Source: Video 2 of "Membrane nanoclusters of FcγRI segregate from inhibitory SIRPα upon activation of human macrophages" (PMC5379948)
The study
The authors use super-resolution, TIRF and confocal microscopy to examine how the Fc receptors FcγRI and FcγRII and the inhibitory receptor SIRPα are arranged on primary human monocyte-derived macrophages, with or without Fc receptor ligand on the glass.

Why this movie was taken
It is the live view of FcγRI on the activating surface; Video 1 is the counterpart on non-activating poly-L-lysine. Cells were labelled in suspension with a directly conjugated, non-blocking anti-FcγRI antibody (Alexa Fluor 488, shown in grey) and imaged as they landed on glass coated with human IgG, the ligand of Fc receptors. TIRF shows only labelled receptor close to the glass. Left: the wider view, with a white box; right: apparently the boxed region enlarged. The printed clock runs from 00:00 to 09:28 (min:s); frames were taken every 200 ms. Scale bars are drawn, but their lengths are not given.

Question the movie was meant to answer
How do the cell's contact area and the distribution of FcγRI at the glass change, if at all, over time after the cell meets IgG?

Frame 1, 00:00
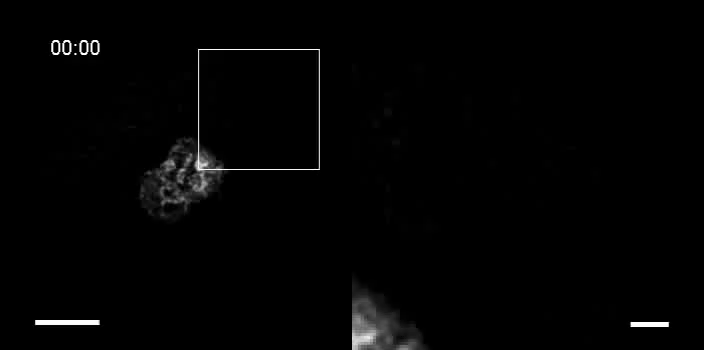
A human macrophage is landing on glass coated with IgG, the ligand its Fc receptors use to recognise antibody-coated targets. FcγRI binds the Fc part of IgG with high affinity and signals through the ITAM-bearing common γ chain. In other work, Src-family kinases and Syk then drive actin assembly that pushes membrane outward over the opsonised surface, as in phagocytosis. A flat, IgG-coated coverslip cannot be engulfed, so a responding cell would be expected to spread over it in "frustrated" phagocytosis. The experiment asks whether the contact grows and whether FcγRI rearranges as it meets ligand.

At clock zero the macrophage has already touched down, but only over a small, lobed footprint; the boxed area beside it is still almost entirely bare glass, with just the cell's edge reaching into one corner. Within the footprint FcγRI lies in an uneven mesh of bright ridges and loops around dim gaps, with fainter signal toward parts of the margin. Suspended macrophages have folded, ruffled surfaces, so this mesh probably reflects membrane folds pressed against the glass. Because TIRF brightness rises with both receptor density and closeness to the glass, the pattern alone does not show that FcγRI has clustered on IgG.

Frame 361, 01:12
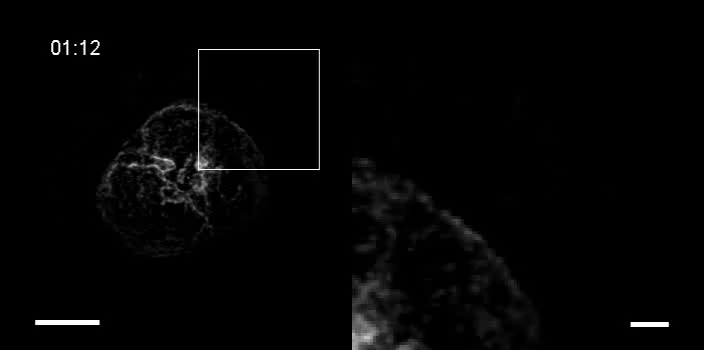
The macrophage is spreading fast over the IgG, as expected of frustrated phagocytosis: in just over a minute its contact roughly doubles in width and grows between three- and fourfold in area. It first advances as separate lobes, which broaden and merge into a rounder footprint, suggesting that several patches of membrane protruded independently. Actin assembly downstream of Fc receptors probably drives this, though neither actin nor signalling is labelled.

FcγRI does not spread evenly with the contact. The central ridges stay largely in place, and bright seams persist where lobes meet, probably folds or overlapping membrane held at the glass. Newly laid membrane carries sparse, fine puncta, perhaps because unfolding dilutes the receptor; bleaching could add to the dimming. At about 01:00 the middle of the boxed margin almost stops, while the neighbouring lobe keeps advancing. A thin FcγRI-rich rim then appears along this stalled edge and about doubles in brightness by 01:12, while a strand just inside it does not brighten. This could be receptor gathering where the edge rests on IgG, or membrane folding double there; this label alone cannot separate them.

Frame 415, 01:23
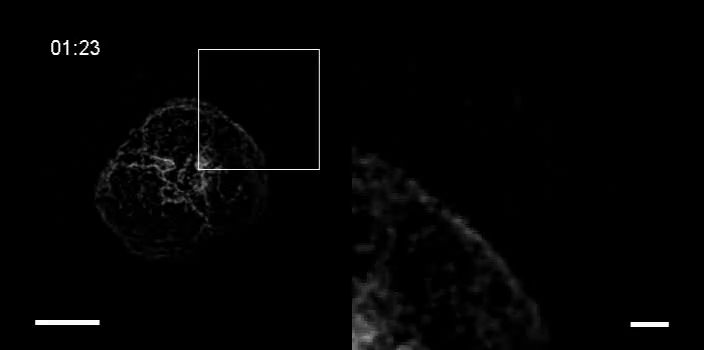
The macrophage's spreading has slowed: over these 11 seconds its margin creeps outward only slightly along the neighbouring lobe, well below its average pace since landing, and hardly at all in the middle of the boxed region. Actin-driven protrusion is probably meeting rising membrane tension as surface folds are used up, though a brief pause between bursts of advance would look the same.

The FcγRI-rich rim keeps brightening until about 01:22 and becomes more continuous while holding its place. Receptor therefore seems to gather at an edge that has already stalled, rather than being carried outward by a moving one, though a fold growing there still fits. Along the neighbouring lobe, faint signal appears just outside the bright arc, so new membrane may be slipping past the older rim in places.

The central ridges and lobe seams hold their positions, consistent with membrane anchored to IgG. Their dimming comes abruptly at the end and affects nearly the whole contact, so it is more likely an imaging or encoding step than receptor loss.

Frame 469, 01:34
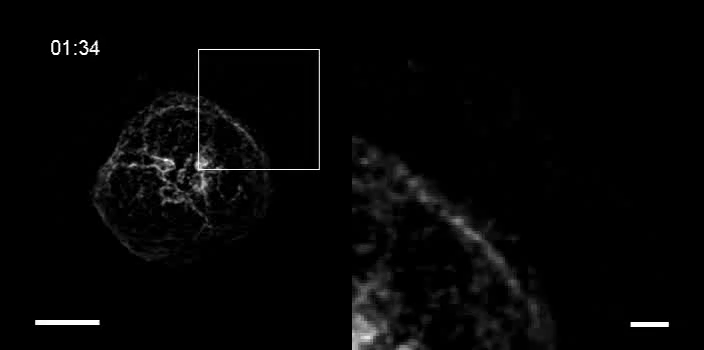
The macrophage is still adding contact slowly, and new membrane now appears to extend past the FcγRI-rich rim instead of pushing it ahead. In the lobe next to the box, the bright arc holds its place while a band of fainter, speckled receptor widens outside it; the opposite margin also creeps outward. Along the boxed margin the rim barely moves, and a faint, irregular fringe appears just beyond its middle by 01:34, perhaps the start of the same step.

This fits the rim having formed on a stalled edge. It probably marks where the margin paused, with receptor held by IgG or a fold pinned there, before a new thin protrusion, probably actin-driven, slips past it. Stepwise advance would fit the slow pace.

The central ridges and seams stay put. Brightness recovers across the whole contact, supporting the view that the earlier dimming was technical, so the brighter rim at 01:34 does not by itself show receptor recruitment.

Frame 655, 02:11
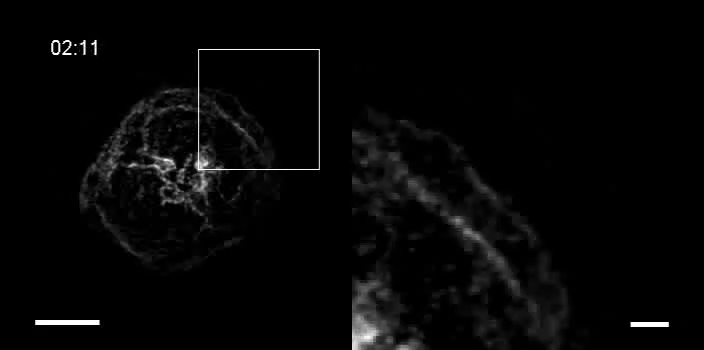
The macrophage has taken another step outward, laying a second FcγRI-lined margin beyond the first. In the boxed region, the irregular fringe spreads past the old rim, becomes a faint separate front by about 01:52, and has mostly stopped advancing by 01:58. Its middle then sharpens nearly in place, while the front extends sideways toward the neighbouring lobe, leaving a dim, speckled band between old and new rims.

This supports stepwise advance: the first rim does not move, and the second becomes distinct as its front slows, as the first did. Actin-driven protrusion probably alternates with pauses in which receptor gathers on fresh IgG or membrane folds at the edge. A thin flap already extended above the glass and then settling into TIRF range could look similar.

The opposite flank also bulges past its former edge, so several sectors are advancing. The central ridges and the seam running outward from them hold position, consistent with anchored membrane. The seam looks fainter at 02:11, but so does nearly everything else, so this does not show a fold lifting.

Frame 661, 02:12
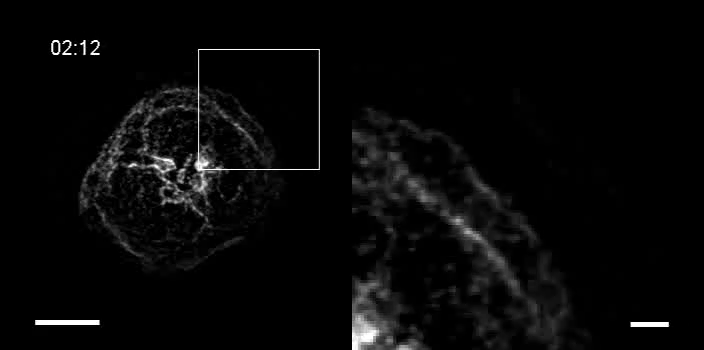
The macrophage does not measurably spread in this second. The first FcγRI rim and the newer margin beyond it hold their places, as do the opposite flank and the central ridges. At the slow, stepwise pace seen since about 01:23, one second is too short for a visible advance, so this neither supports nor weakens the idea of protrusion alternating with pauses.

Fine FcγRI puncta become clearer across the whole contact at once, including the dim areas between the ridges and the band between the two rims. Receptor could not plausibly arrive everywhere together this quickly, so this is a recovery of brightness and image detail. It does show that the dim areas still carry sparse receptor close to the glass, consistent with unfolded membrane lying over the IgG.

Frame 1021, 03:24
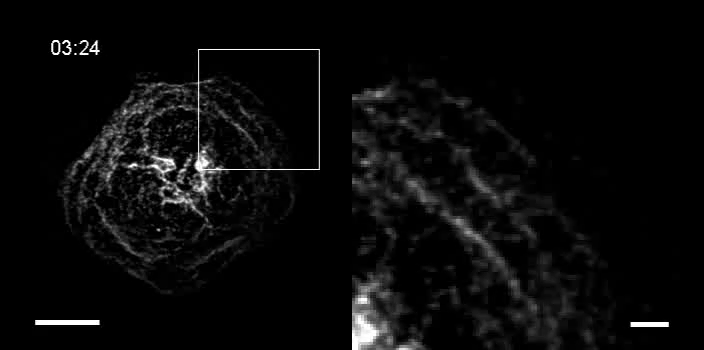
The macrophage keeps spreading over the IgG in steps, and its contact grows by roughly a quarter in 72 seconds. Different sectors advance at partly different times: the flank opposite the box puts out a faint fringe by 02:36-02:48 and has a distinct new margin by 03:00, whereas the boxed region shows mainly scattered puncta beyond its second rim at 03:00 and a thin third front by about 03:09-03:24. Protrusion therefore seems to be controlled partly locally, probably by separate bursts of actin assembly.

The first two FcγRI rims stay in place as new membrane passes them, leaving nested arcs that record former margins. Similar arcs run along the opposite flank, so this is not peculiar to the box. It strengthens the case for receptor held on IgG or folds pinned at each pause, though a flap settling onto the glass could still produce a new front.

The central ridges also persist. One bright FcγRI spot appears inside the contact, away from the box, at about 02:50 and brightens at a fixed position until about 03:20. The gradual build-up suggests a growing receptor cluster or membrane coming closer to the glass, though a vesicle near the membrane also fits.

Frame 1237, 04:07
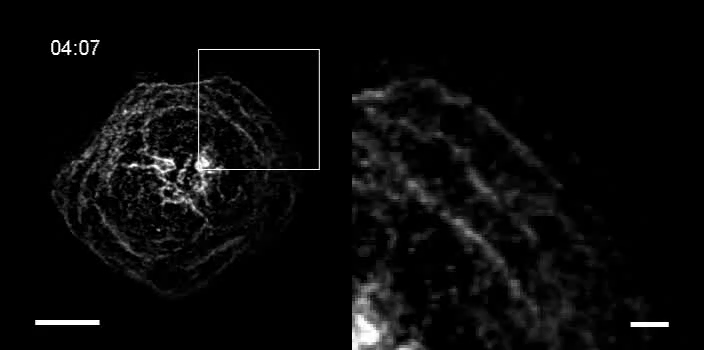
The macrophage's spreading has slowed to a few local advances, while its newest margin in the boxed region matures. The third front there hardly moves outward. Its faint, broken line joins into a thin, continuous FcγRI-lined edge by about 03:53 and lengthens sideways along the margin through 04:07. This repeats the second rim's sequence, in which a front stalls before its rim sharpens, and so supports receptor gathering on IgG, or a fold forming, during pauses. The edge of a thin flap settling progressively onto the glass would also fit.

On the far side of the cell from the box, a faint fringe appears by 03:38-03:46 and becomes a pointed new margin by 03:53-04:00, so protrusion, probably actin-driven, is still locally controlled.

Both older boxed rims and the central ridges stay fixed. The bright FcγRI spot noted at 03:24 has not moved either, which favours an anchored cluster or docked vesicle over a freely moving one.

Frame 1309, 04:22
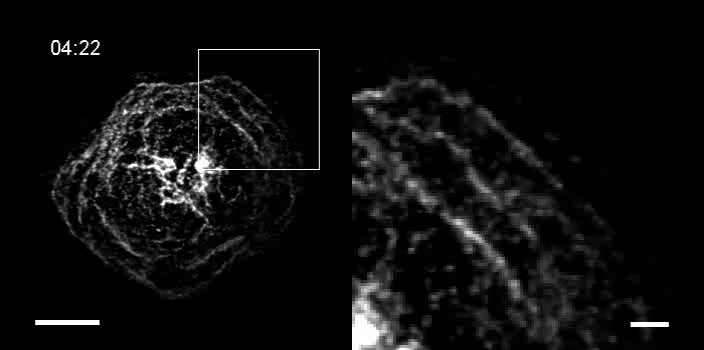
The macrophage is pausing: over these 15 seconds its contact does not measurably grow. The third front in the boxed region, the pointed margin on the far side and the opposite flank all hold their places. FcγRI signal is slightly clearer just past the sideways end of the third front by 04:22, which might be the rim lengthening along the edge. The whole image is brighter then, however, so this is not secure evidence of new membrane.

FcγRI nearly disappears from view at 04:10-04:12 and recovers from 04:14. Rims, ridges and puncta all dim together and return in the same pattern, so a change in focus, illumination or encoding is far likelier than receptor loss or the cell lifting off and re-landing. The brighter centre at 04:22 likewise does not show recruitment.

The nested rims and central ridges remain fixed, still consistent with receptor held on IgG or folds pinned to the glass. A quiet interval this short fits stepwise spreading, but cannot show whether spreading is ending.

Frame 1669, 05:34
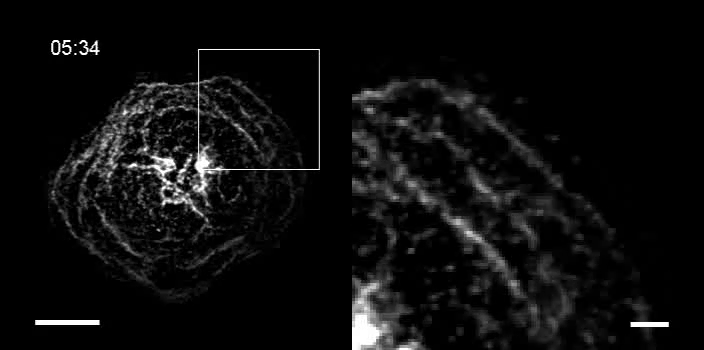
The macrophage has nearly stopped spreading and is mainly completing its newest margin. Its contact grows only about 3% in these 72 seconds, against roughly a quarter in the same span before 03:24. In the boxed region the middle of the third front stays put, but its FcγRI-lined edge lengthens sideways toward the neighbouring flank: scattered puncta join into a thin line by about 04:46-04:58, and a faint continuation appears farther round by 05:10-05:34. The lengthening that was uncertain at 04:22 is therefore real. Sideways-spreading actin assembly or a flap settling progressively onto the glass could both produce it.

Elsewhere, the far-side margin and the flank opposite the box creep outward slightly. The slowdown probably reflects used-up membrane folds and rising tension, though a long pause is possible.

Older rims, central ridges and the bright spot remain fixed, so FcγRI shows no large-scale movement toward the centre. Anchorage to IgG or pinned folds still fit; the label cannot distinguish them.

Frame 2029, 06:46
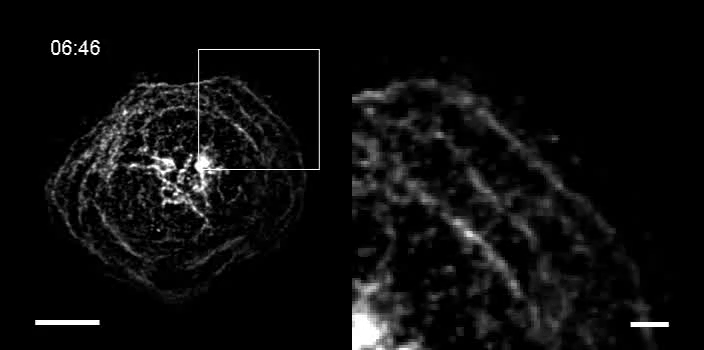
The macrophage has almost reached a plateau: over these 72 seconds its contact gains little beyond a slight creep of the far-side margin. In the boxed region the third front stays in place, but the faint continuation toward the neighbouring flank joins from puncta into a thin, nearly continuous FcγRI-lined edge by about 06:22-06:46. The cell is therefore still finishing an edge without advancing it, again in the order of stall first, rim later.

FcγRI is strikingly immobile. The nested rims and central ridges hold their positions, and so do many of the fine puncta between them, which can be followed at the same spots for over a minute. Free receptor would diffuse away within seconds, so these puncta are probably held, most simply by IgG on the glass. Pinned folds explain them less well than they explain the rims, though small membrane contacts remain possible.

The first rim dims gradually without moving, which could be bleaching, slow receptor loss or a fold flattening.

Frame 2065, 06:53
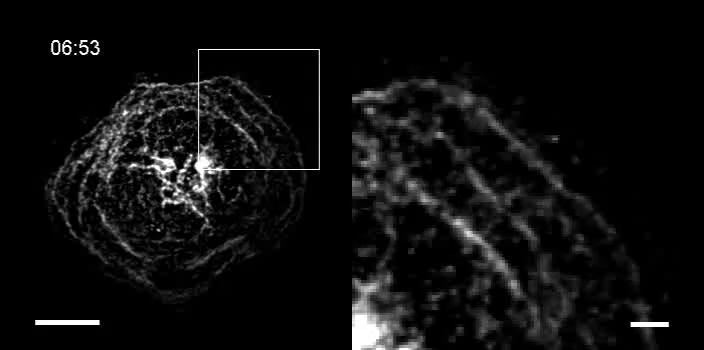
The macrophage does not visibly spread in these seven seconds. The third front in the boxed region, the far-side margin and the central ridges all hold their places, as expected for a contact near its plateau, though so short an interval cannot show that spreading has ended. The first FcγRI rim also keeps its position and does not measurably dim, so any loss of receptor or flattening of a fold there is slow.

Most of the larger FcγRI puncta stay put, which still fits receptor held by IgG. However, fine detail sharpens and shifts slightly across the contact at 06:53 after looking almost frozen, probably an encoding refresh, so the 06:46 case for immobile fine puncta was somewhat too strong. An isolated spot just outside the third front also stays fixed. It could be a small membrane contact ahead of the edge, or labelled material stuck to the glass, and the latter could account for some fixed puncta under the cell too.

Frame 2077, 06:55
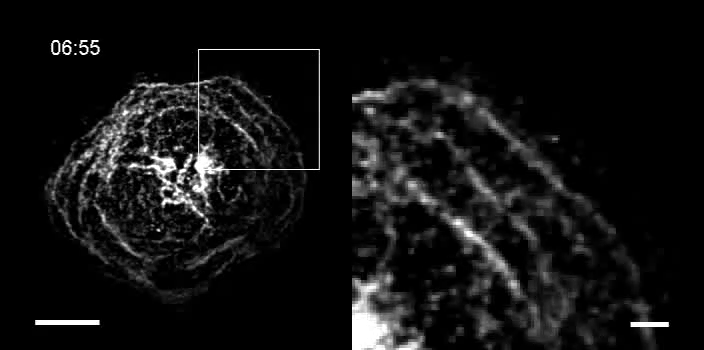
The macrophage does not visibly change in these two seconds. Its third front in the boxed region, both older FcγRI rims and the central ridges all keep their places, as expected for a cell near its spreading plateau, where any remaining creep is too slow to show this quickly.

Between the first rim and the central ridges, the same FcγRI puncta and a thin strand leading toward the bright centre also keep their positions. Holding still for two seconds fits receptor bound to IgG or membrane pinned to the glass. It adds little to the case for anchorage, however, because the movie's compression can hold fine detail artificially still over so short a span. The brightening, by roughly a quarter, is shared across the contact, so it does not show FcγRI recruitment.

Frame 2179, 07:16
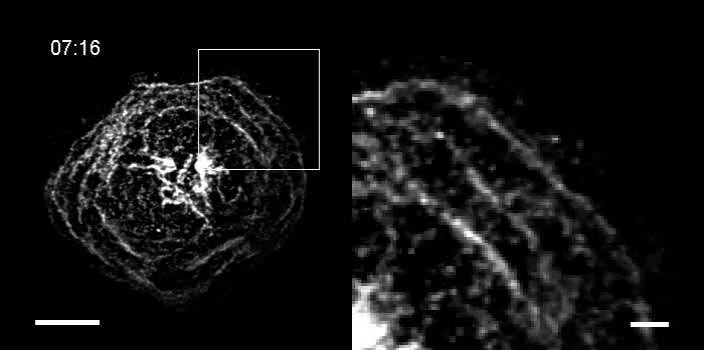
The macrophage stays at its spreading plateau: over these 21 seconds no sector visibly advances. The third front in the boxed region, the far-side margin and the central ridges all hold their places.

The first and second FcγRI rims and several larger puncta inside them also stay fixed while fine detail around them is refreshed. This is better evidence of immobility than the two-second comparison at 06:55, and still fits receptor held by IgG or membrane pinned to the glass.

The thin FcγRI strand leading toward the bright centre also keeps its course. It has run between the first rim and the centre since about 01:00, and by 07:16 it is only about a tenth weaker relative to the first rim, too little to separate a local change from lost fine detail. It is probably a slender membrane fold held close to the glass, although a line of IgG-bound receptor would look the same.

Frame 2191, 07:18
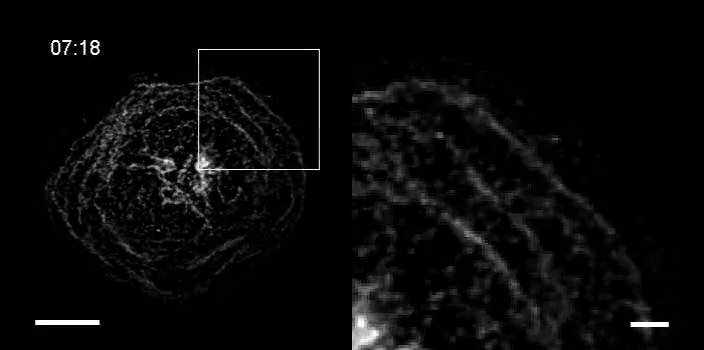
The macrophage does not visibly spread or rearrange in these two seconds. Its outer margin, the nested FcγRI rims and the central ridges keep their positions, as expected at its spreading plateau.

FcγRI signal drops across the whole contact between 07:17 and 07:18, while the pattern of rims, ridges and larger puncta stays the same. Receptor shedding, internalisation or the cell peeling off the IgG would hardly affect every region together this fast without disturbing the margin. A change in illumination, focus or image scaling is far likelier, as in the dip near 04:10. The thin strand leading toward the centre dims in step with the first rim, so it shows no separate change.

The dimming does reveal unevenness in the centre, previously too bright to resolve: a compact peak sits among weaker branching ridges. FcγRI is probably most abundant there, or several membrane folds are stacked near the glass; TIRF brightness cannot separate these.

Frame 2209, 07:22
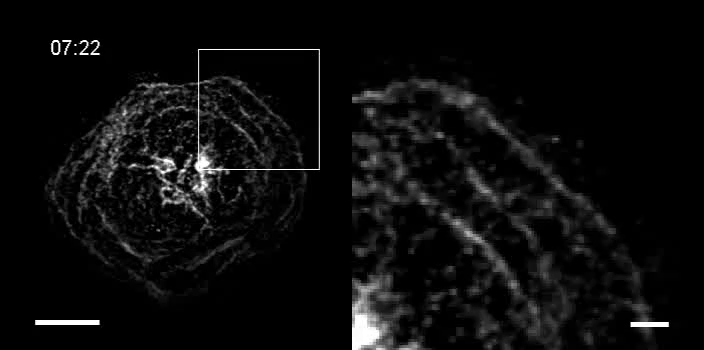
The macrophage holds its spreading plateau, with no measurable advance or retraction over these four seconds. FcγRI signal fades further across the whole contact at 07:19, then recovers from 07:20 to 07:22. The three boxed rims, the larger puncta and the branching central ridges all return in the same places. A cell that had lifted off and re-landed, or lost and replaced receptor, would be unlikely to rebuild this pattern so exactly, so the recovery strengthens the technical explanation given at 07:18. The brighter centre likewise does not show FcγRI moving inward.

The first rim comes back as a clear, continuous arc, still consistent with receptor held by IgG or a fold pinned to the glass. The strand leading toward the centre returns along the same course, less crisp but with nearly the same strength relative to the first rim as before the dip. It therefore shares the recovery, and gives no sign of a local loss of receptor or of a fold lifting here.

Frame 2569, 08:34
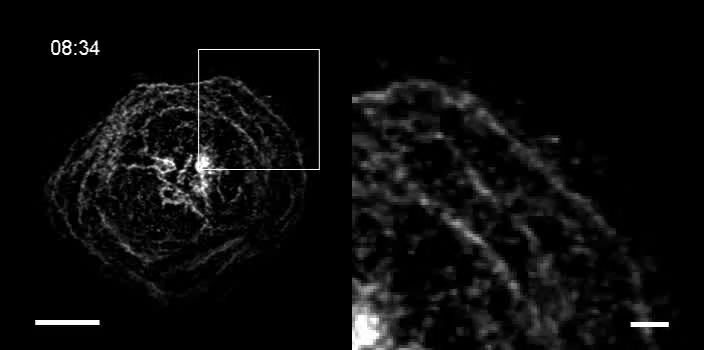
The macrophage has now held its plateau for a further 72 seconds, a span in which its contact grew by about a quarter before 03:24. The third front in the boxed region, the far-side margin and the opposite flank neither advance nor retract. This makes a brief pause less likely, and probably means that spare membrane is used up and tension balances protrusion, although neither is measured here.

FcγRI keeps its arrangement too: all three boxed rims and the branching central ridges stay in place, with no inward flow of the rims. Receptor held by IgG or folds pinned to the glass both still fit. Mild dimming is probably bleaching.

The strand between the first rim and the bright centre is one exception. It is still a thin curve at 07:34, then weakens, breaks up from about 07:58 and is nearly gone by 08:34, with its contrast against the rim down by roughly 40%, while the adjacent first rim remains continuous. A slender fold flattening or lifting is likely, though near the detection limit lost signal could contribute. The bright spot elsewhere in the contact also fades by about a third relative to the whole contact without moving, perhaps by bleaching, dispersal or receptor leaving the surface.

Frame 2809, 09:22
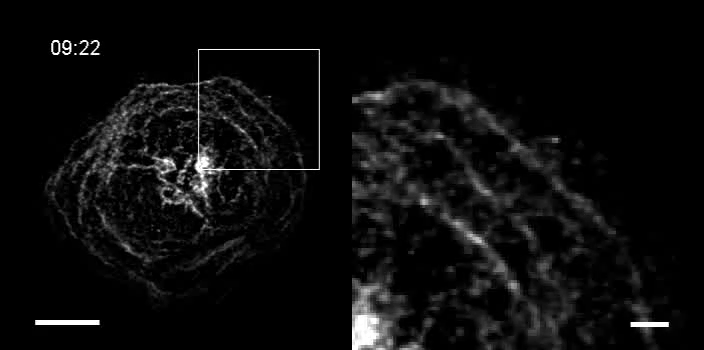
The macrophage holds its plateau for another 48 seconds. The third front in the boxed region, the far-side margin and the opposite flank neither advance nor retract. With almost no growth since about 06:46, spreading has probably ended rather than paused, although the forces holding the edge are not measured here.

FcγRI keeps its nested arrangement, with all three boxed rims and the branching central ridges staying in place. When macrophages spread on IgG that can move in a lipid bilayer, receptor–IgG complexes form at the edge and then travel to the cell centre (PMC4789268). The rims here do not drift inward, probably because this IgG is fixed to the glass and holds the receptor; pinned folds still fit too.

The second rim and third front dim slightly, probably from bleaching. The first rim stays clear, and a spot at one end stands out a little more by 09:14-09:22, too small a change to show clustering. The strand toward the centre does not recover and fades further to a bare trace, making its weakening since 07:34 more convincing, with a fold flattening or lifting still the likeliest cause.

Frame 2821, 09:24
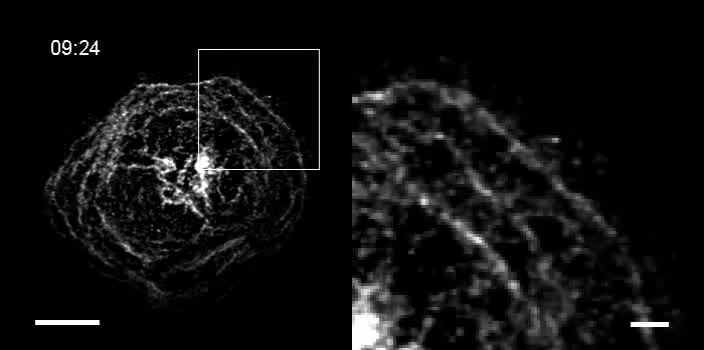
The macrophage does not visibly spread or retract in these two seconds. Its third front in the boxed region, the far-side margin and the central ridges all hold their places, as expected at a plateau, although so short a span adds little evidence that spreading has ended.

FcγRI signal becomes about a third brighter, and crisper, across the whole contact by 09:24, with rims, ridges and puncta in the same pattern, so this is a shared imaging or encoding step, not recruitment. The second rim and the third front, including its faint sideways end, are clearer again. The step is far larger than their earlier slight dimming, so it cannot show whether that was bleaching.

The strand toward the bright centre remains only a bare trace even with this better detail, which makes its weakening more secure. A slender fold flattening or lifting remains likeliest. The spot at one end of the first rim brightens only along with its surroundings, so it still gives no sign of clustering.

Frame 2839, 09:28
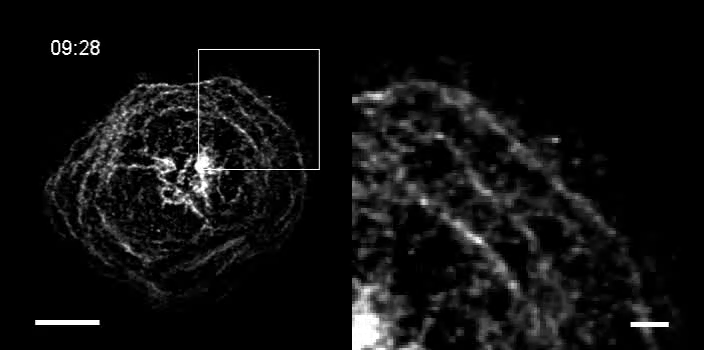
The macrophage does not visibly spread, retract or rearrange FcγRI in these last four seconds. Its third front in the boxed region, the two older rims and the central ridges all keep their places, and the slight softening of fine detail is shared across the contact. The strand toward the bright centre is still barely traceable.

The recording therefore ends with the cell at its plateau. Its contact grew quickly at first, then in local steps, gained only about 4% between 04:22 and 06:46, and barely changed after that. FcγRI went from a central mesh to a set of nested rims that mark former margins and did not move inward. The simplest reading is that actin-driven protrusion alternated with pauses, and that receptor was held by IgG, or folds were pinned, at each stalled edge. Receptor density and membrane closeness remain unseparated here, and only comparison with the poly-L-lysine cells can show how much of this depends on IgG.

